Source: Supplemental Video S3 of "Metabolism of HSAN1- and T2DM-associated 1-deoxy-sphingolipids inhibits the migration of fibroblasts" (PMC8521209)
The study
The authors add sphingoid bases, either canonical or of the atypical 1-deoxy type that is raised in the neuropathy HSAN1 and in type 2 diabetes, to cultured NIH-3T3 mouse fibroblasts, and follow the cells in a scratch assay used as a simple model of wound healing.

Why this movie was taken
It is one of a set comparing added lipids. From the text, this one should be cells given 1-deoxy-sphingosine (Δ14Z) at a dose below 4.8 µM; the caption gives no treatment, and the exact dose is not stated. A confluent layer was treated with Mitomycin C for 2 h to prevent proliferation, scratched with a pipette tip to leave a cell-free gap, rinsed, and given medium with the lipid. Single-panel, label-free phase contrast in grey, 6.4× magnification; no fluorescent marker. The methods give one image every 30 min for 48 h (95 frames here, about 47 h at that interval). No clock or scale bar is visible in the frames supplied.

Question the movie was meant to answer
How do the position, shape and internal appearance of the cells on both sides of the gap behave over time with this lipid present?

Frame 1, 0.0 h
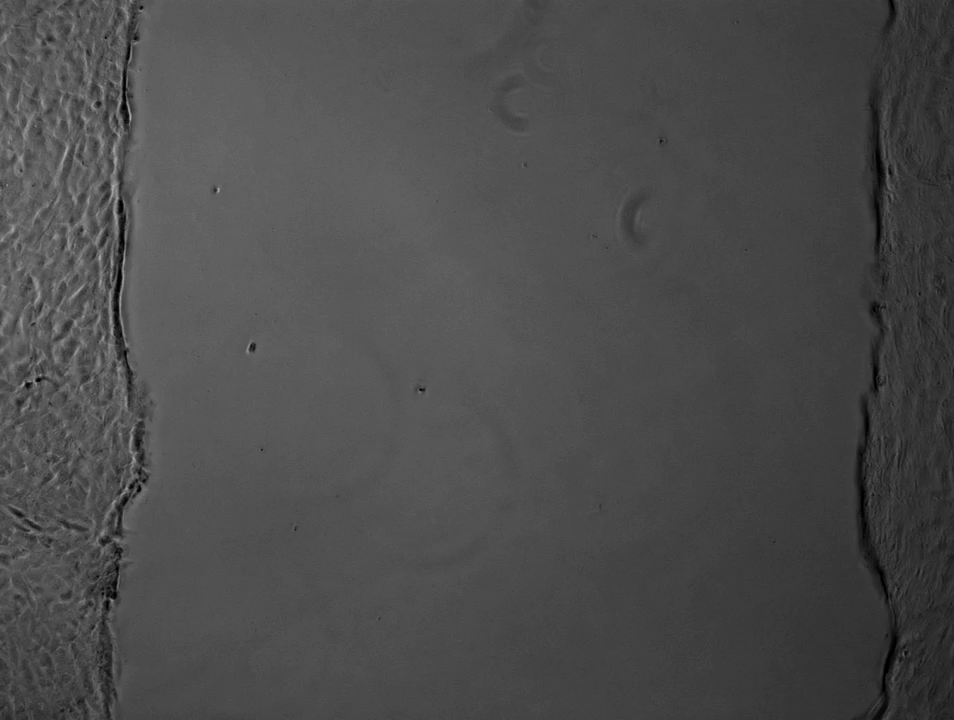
Two sheets of NIH-3T3 fibroblasts face each other across a strip stripped bare by the pipette tip. In a scratch like this, fibroblasts that lose their neighbours normally polarise toward the open side. Rac-driven actin polymerisation pushes out lamellipodia, new integrin adhesions grip the substrate, and myosin II pulls the cell body and rear forward. Fibroblasts hold each other only loosely, so they often advance as individuals rather than as a sealed sheet. Mitomycin C crosslinks DNA and blocks division, so any filling should come mainly from migration and spreading.

The added lipid, 1-deoxy-sphingosine, lacks the C1 hydroxyl. Cells therefore cannot phosphorylate it to a sphingosine-1-phosphate-like signal, build it into sphingomyelin or glycosphingolipids, or clear it through S1P lyase, though they can N-acylate it [PMC12749609]. In HeLa cells this Δ14Z form was less toxic than the saturated base [PMC12749609]. The experiment asks whether this load alters motility, shape or internal structure.

At the start, the cells on both sides are confluent, packed as short spindles and polygons, with no obvious large vacuoles at this magnification. Both margins are abrupt, and the thick, high-contrast lip along them suggests a sheet edge heaped or folded by the scratch. A thin fringe and a few fine spikes reach just past the left lip, more likely retraction fibres or torn cell remnants than new lamellipodia so soon after wounding. The gap itself holds only scattered specks, probably debris; the margin cells have not visibly begun to migrate.

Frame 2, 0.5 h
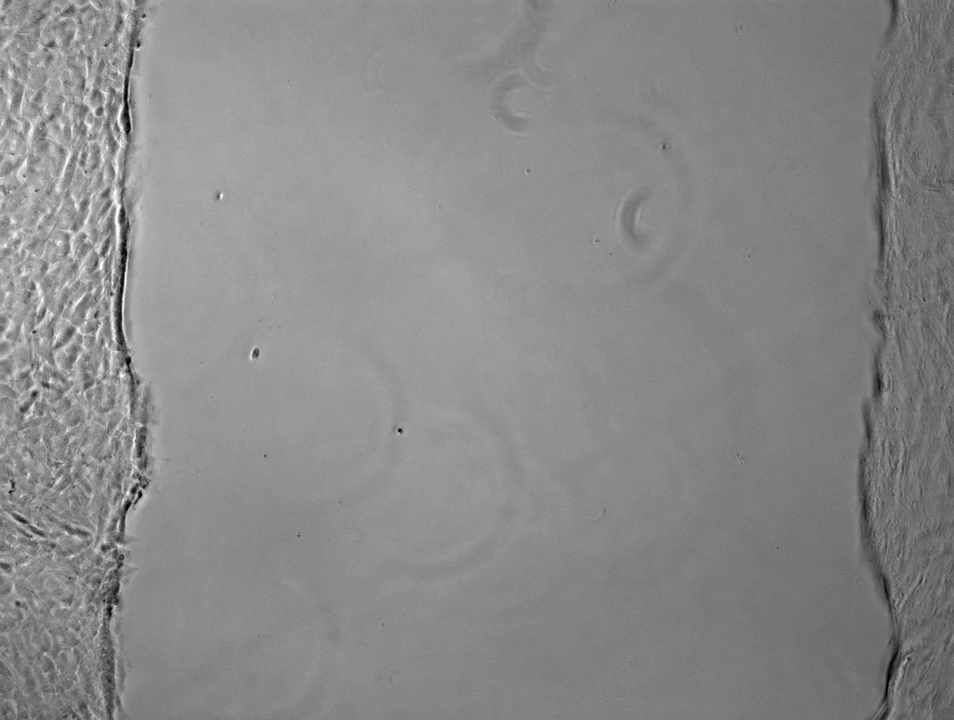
The margin fibroblasts are still in the lag that normally precedes migration: after half an hour neither sheet has visibly advanced, and the heaped lip keeps nearly the same contour on both sides. In other scratched fibroblast layers, this is when cells reseal torn membrane and begin to polarise, with Rac activation and new adhesions toward the free side; none of that can be seen directly here. A pause this early therefore says nothing about whether 1-deoxy-sphingosine slows motility.

The fringe and fine spikes past the left lip look much the same as at the start, which fits passive remnants better than growing lamellipodia. A faint, flat texture beside the upper lip may be the first spreading, but it is too close to the lip's optical halo to call.

Inside the sheets, cells remain confluent with no clear vacuoles. Their outlines look crisper, but the whole field brightened, so I would not read this as rounding or a lipid effect.

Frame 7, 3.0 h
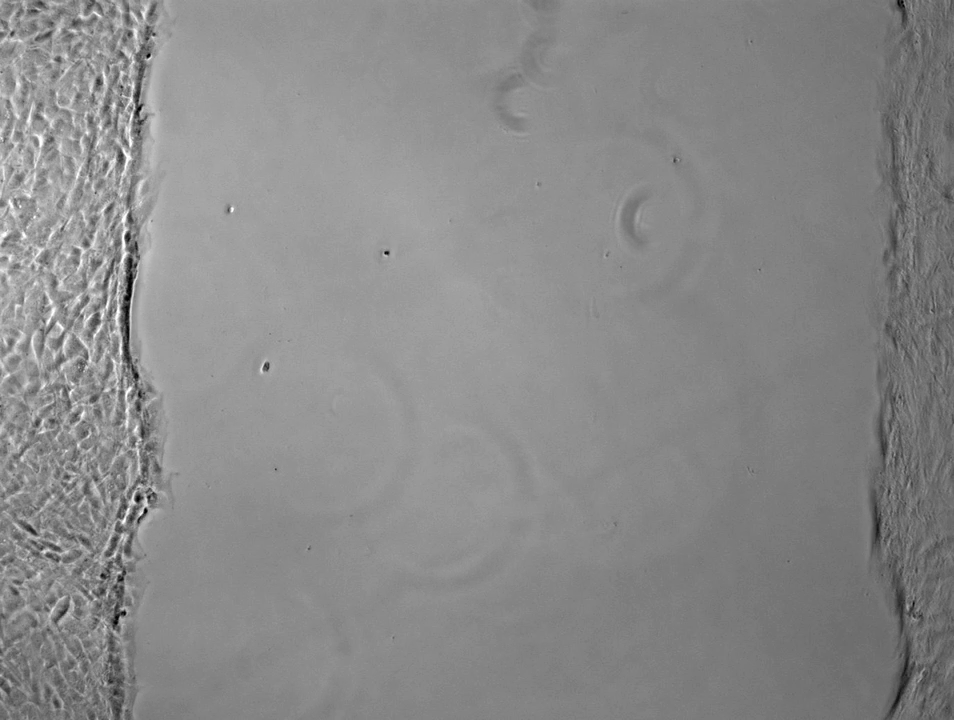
The left margin fibroblasts are starting to leave the lag phase: they are spreading before they travel. From about 1 h, thin, faint, fan-shaped sheets appear past the upper part of the lip. By 3 h they form a ragged fringe along more of the margin, still only about a cell's width or less. Such flat, low-contrast sheets fit lamellipodia, probably driven by Rac and Arp2/3 actin assembly on new adhesions, while the cell bodies stay behind. The margin's small sideways shift is shared by specks stuck in the gap, so it is stage drift, not advance.

The heaped lip is also coming apart. Its upper stretch thins and breaks into dark beads, while the middle stays thick; the right lip also becomes fainter and more uneven. Folded cells are probably flattening back onto the substrate, and damaged ones rounding up, though focus may contribute on the right.

Cells behind the edge remain confluent without obvious vacuoles. Early protrusion therefore still occurs with the lipid present, but its speed cannot be judged without a control.

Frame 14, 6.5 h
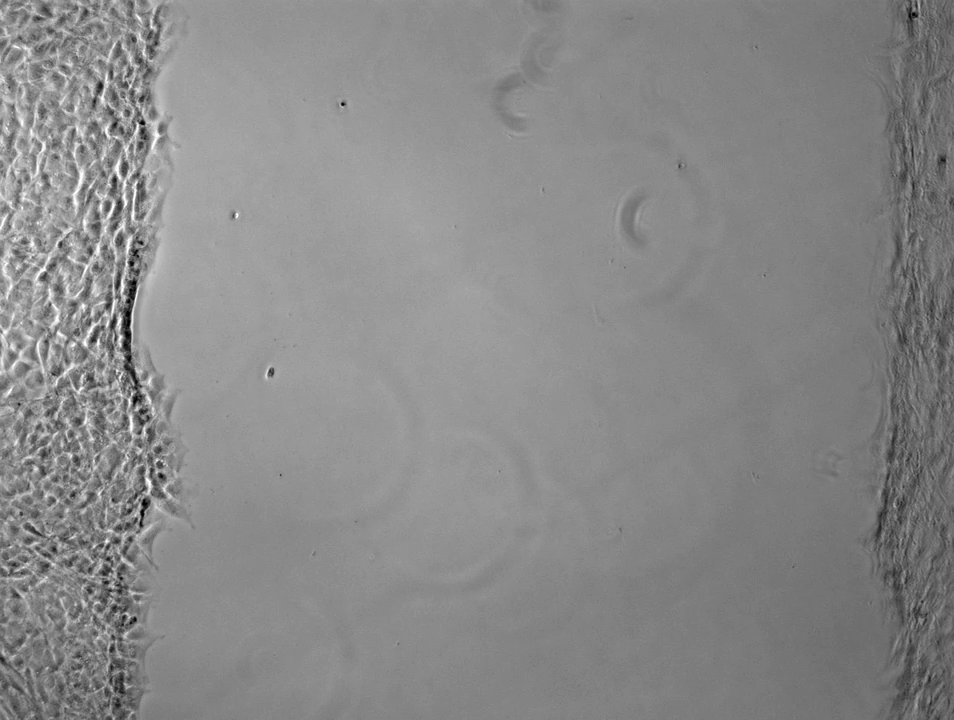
The left margin fibroblasts are moving from spreading to polarising individually. The smooth fringe of lamellipodia has sharpened into separate pointed fans, most clearly just below the thick lip and at the upper margin. Their tips reach roughly one to two cell widths past the lip, while the lip itself has barely moved beyond stage drift. Protrusion therefore still outruns cell-body movement, probably because new adhesions hold the front before myosin II can pull the rear free.

The heaped lip keeps resolving into separate dark bodies, but its concave middle stretch stays thick and protrudes least, perhaps because folded cells there have little free basal surface. On the right, the thick lip has largely flattened by about 5 h, and faint lamellae now edge past it, so both sheets are responding.

The first change inside cells shows where they flatten out below the concave stretch: a few small, bright granules lie near the nuclei from about 6 h. They may be vesicles or lipid droplets, and flattening alone could make them easier to see. Deeper cells look coarser, with darker centres and brighter borders; they may be thickening, but focus could do this too.

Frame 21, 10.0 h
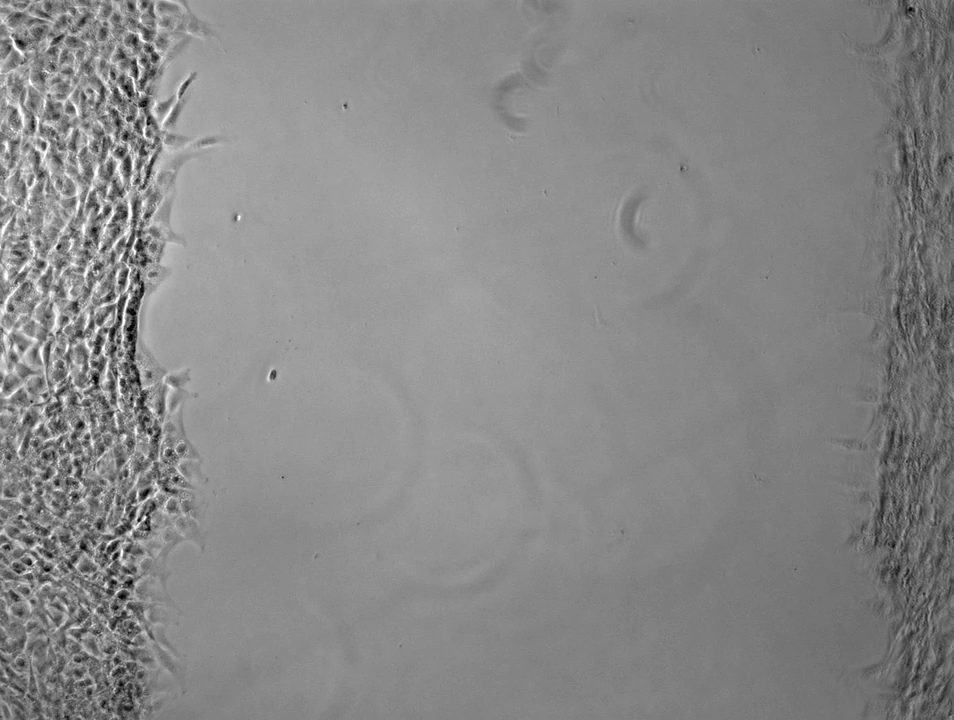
The left margin has begun to release individual fibroblasts, so in places cell bodies now follow their protrusions. Until about 8 h the fans mostly broadened. By 9 h a slender cell juts straight out from the upper margin, and by 10 h its thicker, darker part lies ahead of a thin stalk that still reaches the sheet. A second spindle beside it points obliquely along the edge. This shape suggests a front held by adhesions while myosin II draws the body forward and the rear lets go slowly. The differing headings fit loosely coupled cells that steer individually.

Just below the concave stretch, the fringe is now made of broad, flat cells whose round nuclei lie beyond the old lip, so bodies as well as lamellae have crossed it. The concave stretch itself remains thick and lags. The right sheet also sends out separate thin processes from about 8 h.

Bright granules now crowd around the nuclei of those flat margin cells, plainer and more numerous than at 6.5 h. Phase contrast cannot tell vacuoles from lipid droplets, nor link them to the lipid. Granular cells nonetheless spread, and the lipid has not blocked polarisation or early body movement, though most of the gap remains empty.

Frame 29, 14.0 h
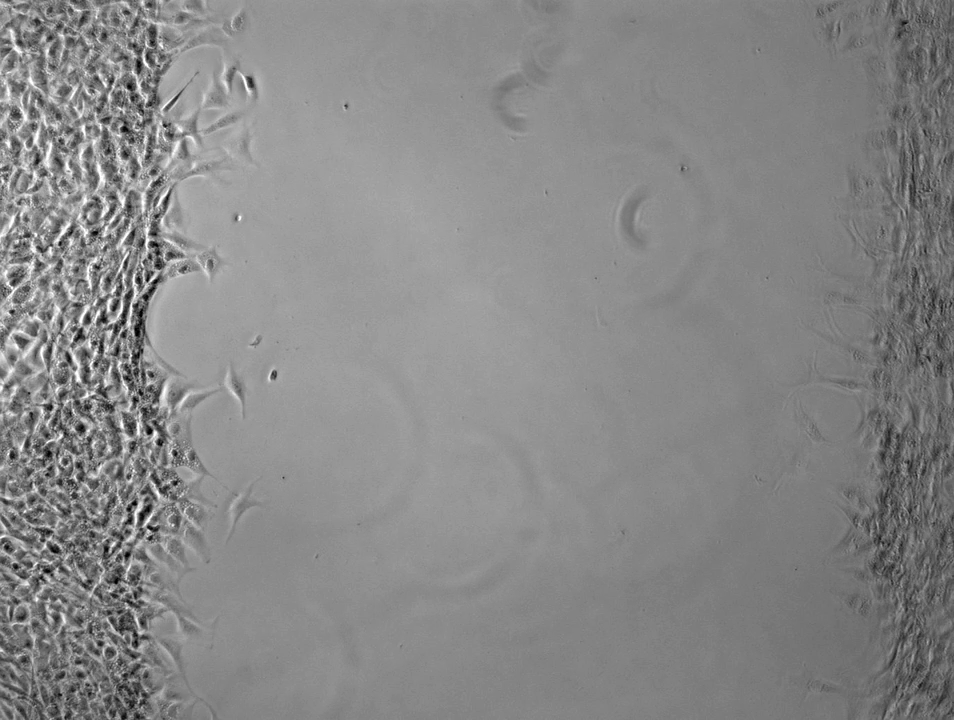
Several left margin fibroblasts have completed the step that was only beginning at 10 h: their rears have let go, and they now crawl as single cells. The slender upper cell pulled free between 10.5 and 11 h, as a separate, compact cell then lies ahead of its former tip, and the oblique spindle beside it let go by about 11.5 h. Below the concave stretch, a protrusion lengthens until 12.5 h, and by 13.5 h a cell sits detached beyond it. Another has separated farther down. That cell below the concave stretch lies nearly parallel to the margin by 14 h, so release does not guarantee steady forward travel; free fibroblasts probably rebuild their front as Rac activity shifts.

The concave stretch still lags, its smooth arc slung between protruding groups. This suggests a taut edge under actomyosin tension, which could suppress protrusion there. Right-sheet cells now send out long, branching processes, though poor focus hides their bodies.

Granules keep accumulating: below the concave stretch several flat margin cells are packed with bright, round bodies around the nucleus, and smaller ones dot cells above it, while neighbours look clear. They could be vacuoles or lipid droplets; phase contrast cannot identify them or link them to the lipid.

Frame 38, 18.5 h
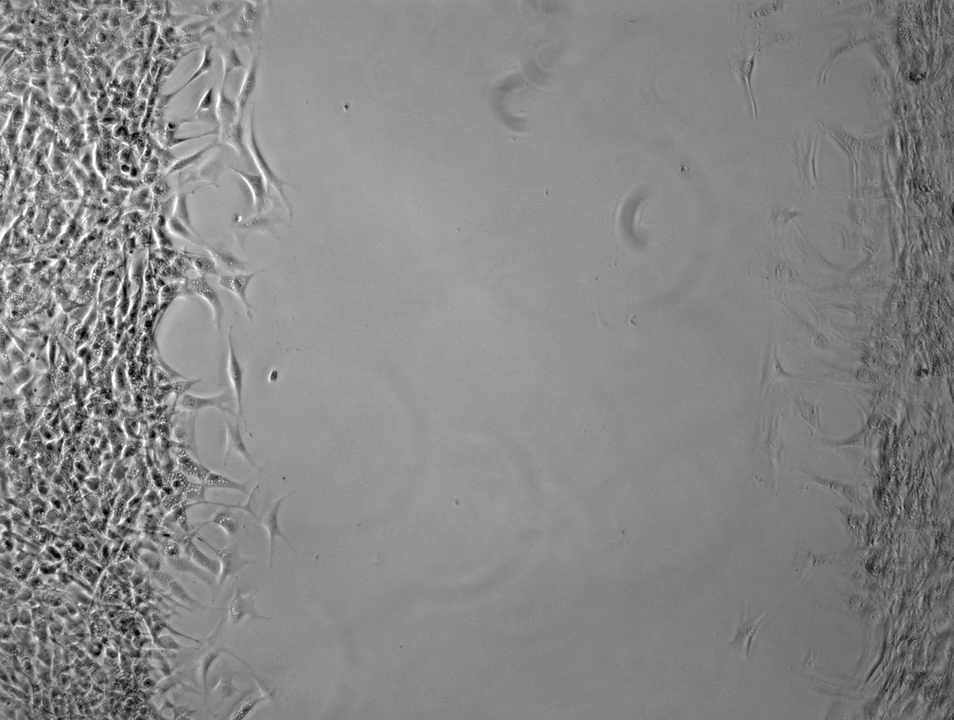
The fibroblasts now invade as two loose networks, and the right sheet gains more ground than the left. By 18.5 h several right-sheet cells lie well ahead of their margin; the uppermost leader shifts inward between 15.5 and 17 h, then slows. On the left, the upper spindles creep forward, while more cells fill in behind them. One group swings out around the open pocket beneath them between 17 and 18 h.

Many left leaders lie along the margin rather than across the gap. The cell below the concave stretch has lengthened without moving forward, and a process from the margin reaches it again from about 15 h, so its release was not lasting. Contact with neighbours probably redirects Rac activity, while opposed ends pull against each other. The taut arc still lags, though cells above it now curve down its outer side.

Bright inclusions are now coarse enough in some lower left cells to look like vacuoles, packed around the nucleus, and they also fill two front cells above the arc. They may be vacuoles or lipid droplets; these cells still spread and extend processes.

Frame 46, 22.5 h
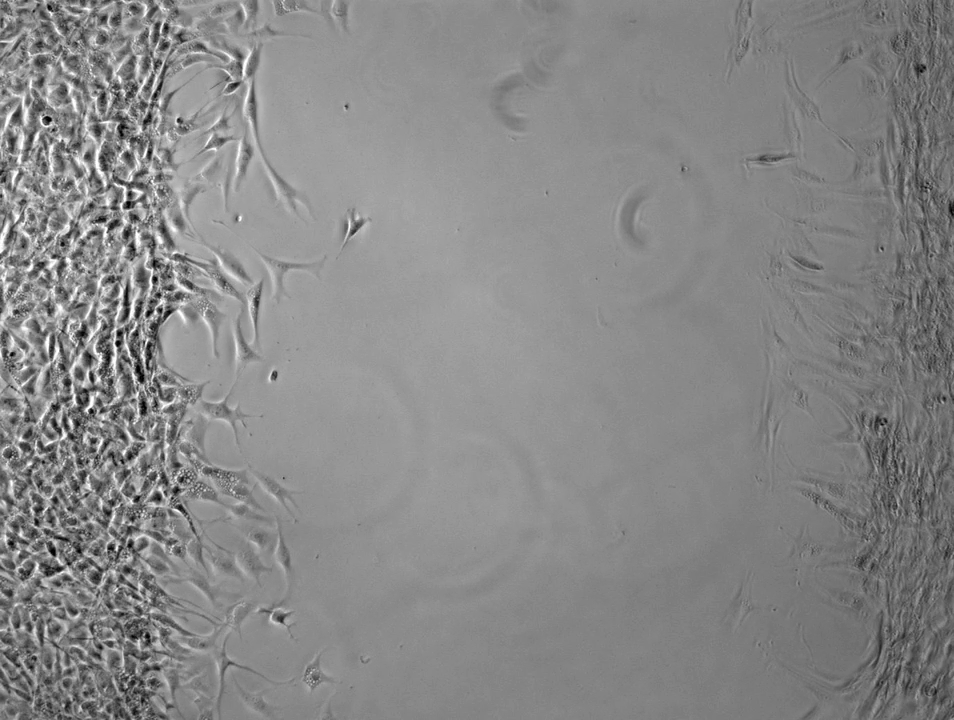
The left fibroblasts now send free scouts into the gap, a reversal of the lead: the right front thickens with cells but gains little new ground. Above the old arc, a leader first travels with two elongated neighbours, sweeping outward until 21 h. By 22 h it is alone, having jumped more than in the preceding hour, and then nearly stalls. Its compact shape suggests elastic recoil after its rear adhesions or cell contacts gave way, followed by rebuilding of its front. Lower down, two compact cells lead by 22.5 h but differ: one is packed with vacuole-like bodies and stays spread, while the other, a granular spread cell at 20 h, has contracted into a dark body on thin fibres and is probably starting to round.

On the right, one cell moves mostly along the margin from 20 h and turns toward the gap by 22 h, so motility does not always mean closure.

The open pocket at the concave stretch narrows as cells curl in from above, though its inner arc barely advances.

Bright inclusions are plainer in several left margin cells, including the spread lower leader, so they do not preclude migration; their identity stays unknown.

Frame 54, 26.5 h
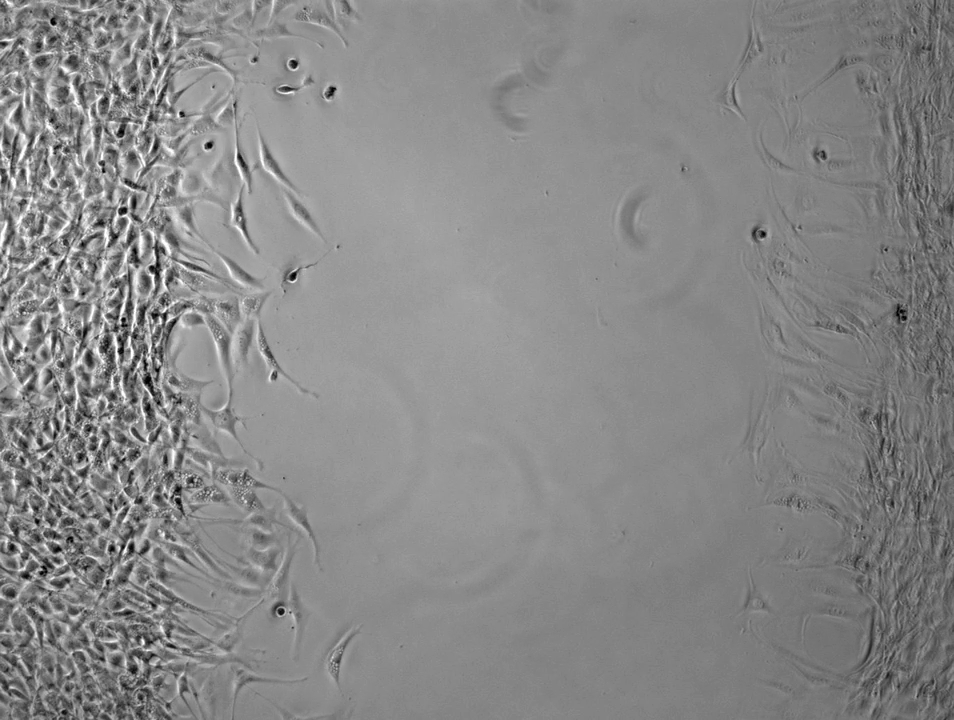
Several of the foremost fibroblasts are losing adhesion and rounding up, so the front is losing cells about as fast as it gains ground. The free left scout runs along the margin rather than across the gap, elongating at 24 h. By 24.5 h it has contracted, and at 26–26.5 h it is an almost stationary, dark, irregular body. A forked cell above the pocket collapses between 25 and 26 h, trailing a thin retraction fibre. The contracting lower leader is a bright-rimmed sphere by 24.5 h, and a cell among spread neighbours behind the upper front rounds by 24 h. On the right, one spindle advances, then rounds by 26.5 h.

Mitosis also rounds cells, but Mitomycin C should block it, and bodies that stay round for two hours or more without visible division suggest death or failed attachment. The lipid, Mitomycin C or isolation could each contribute, though isolation cannot explain the cell that rounded among neighbours.

Others keep migrating: the vacuolated lower scout elongates and advances, and the upper left chain separates into spindles. Cells nearly enclose the pocket. Coarse, vacuole-like bodies crowd several lower left cells that stay spread. The lower leader that rounded had been granular, whereas the forked cell and the upper scout carried few granules, so inclusions and rounding are not tightly linked.

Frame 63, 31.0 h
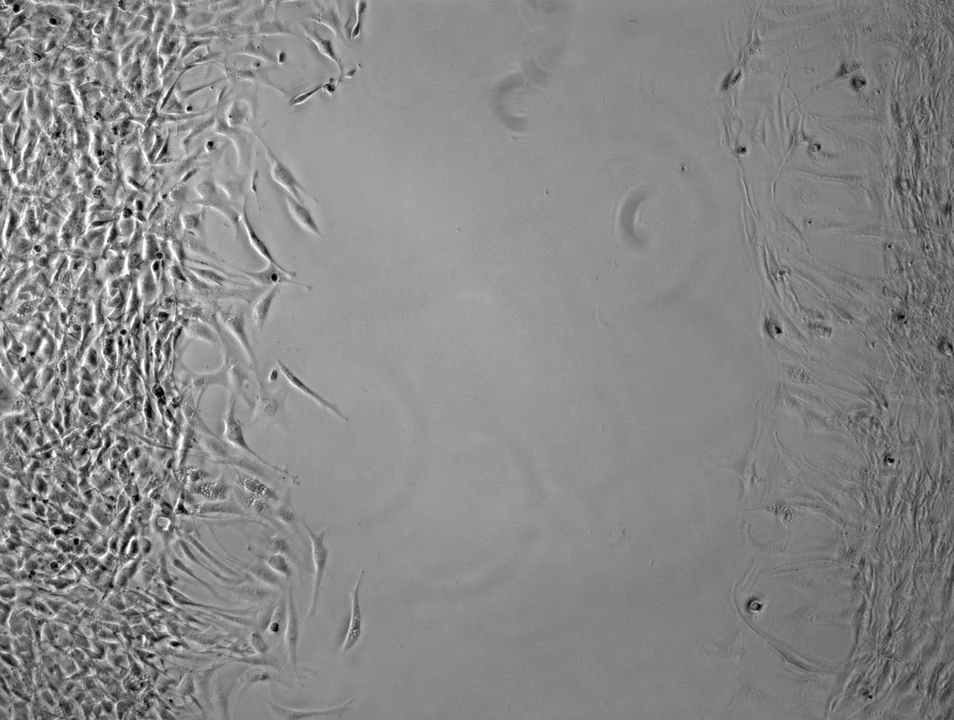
The front has stalled: fibroblasts still move, but reversals and rounding cancel most of the gain, and the gap stays almost as wide as at 26.5 h. At the pocket's outer edge, one left spindle rides outward and frees its rear at about 29.5–30 h. An upper spindle instead reverses polarity: its body travels back up its long process, leaves a thin tail by 29.5 h, and reaches the stationary dark scout. The granular lower leader turns parallel to the margin.

More cells round up on the right, including a triangular leader that has contracted by 28.5 h and stays round, and the uppermost spindle by 31 h. Dark bodies also become commoner within both sheets, suggesting that isolation is not the only cause. One round body nevertheless slides along the right front, perhaps carried by neighbours, and the collapsed left cell recoils onto a margin cell, so rounding is not immediate loss.

Cells bridge and subdivide the pocket. Coarse granules or vacuoles mark cells on both fronts, and in the lower left sheet a single bright, vacuole-like body swells from 28.5 h to about the size of a nucleus, perhaps by fusion of smaller ones; without a control, the lipid's part stays unproven.

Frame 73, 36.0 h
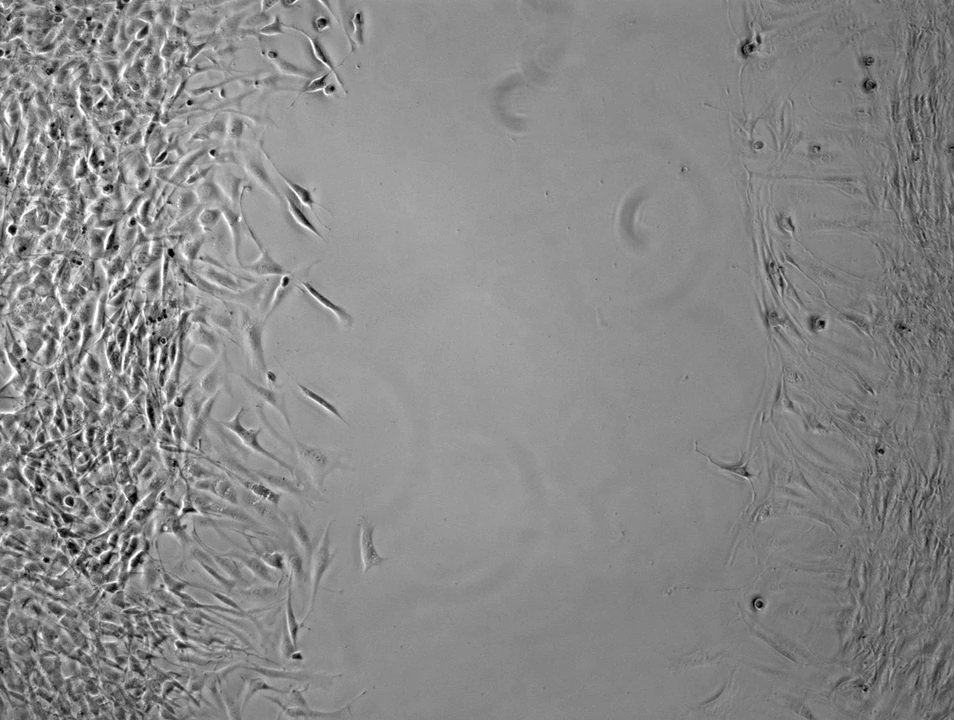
The fibroblasts still move, but mostly by freeing their rears or crawling along the front, so closure remains slow. Above the pocket, the long left spindle squeezes past the round dark body at its tip by 33.5 h, then draws in its rear and lies just ahead of it by 36 h, perhaps still tethered. This looks like sustained front adhesion with delayed, myosin-driven tail retraction. The neighbouring free spindle instead shortens from behind while its tip stays put. The lower scout reverses along the margin, turning ragged at 33.5 h and broadly spread by 36 h, probably rebuilding its front.

A flat granular cell advances below the pocket, which cells have now nearly filled. On the right, one leader lengthens its process into the gap while its body hardly follows.

Attachment loss continues. A coarsely granular right-sheet cell rounds by 33.5 h, another case of granularity and rounding in one cell, though cause is unproven. Deeper in the upper right sheet, two round bodies side by side resemble a division, but at 31 h one was already round and the other a spread neighbour, making successive rounding likelier. The swollen bright body in the lower left sheet breaks into smaller pieces from about 33 h, as if the vacuole had ruptured or its cell were dying.

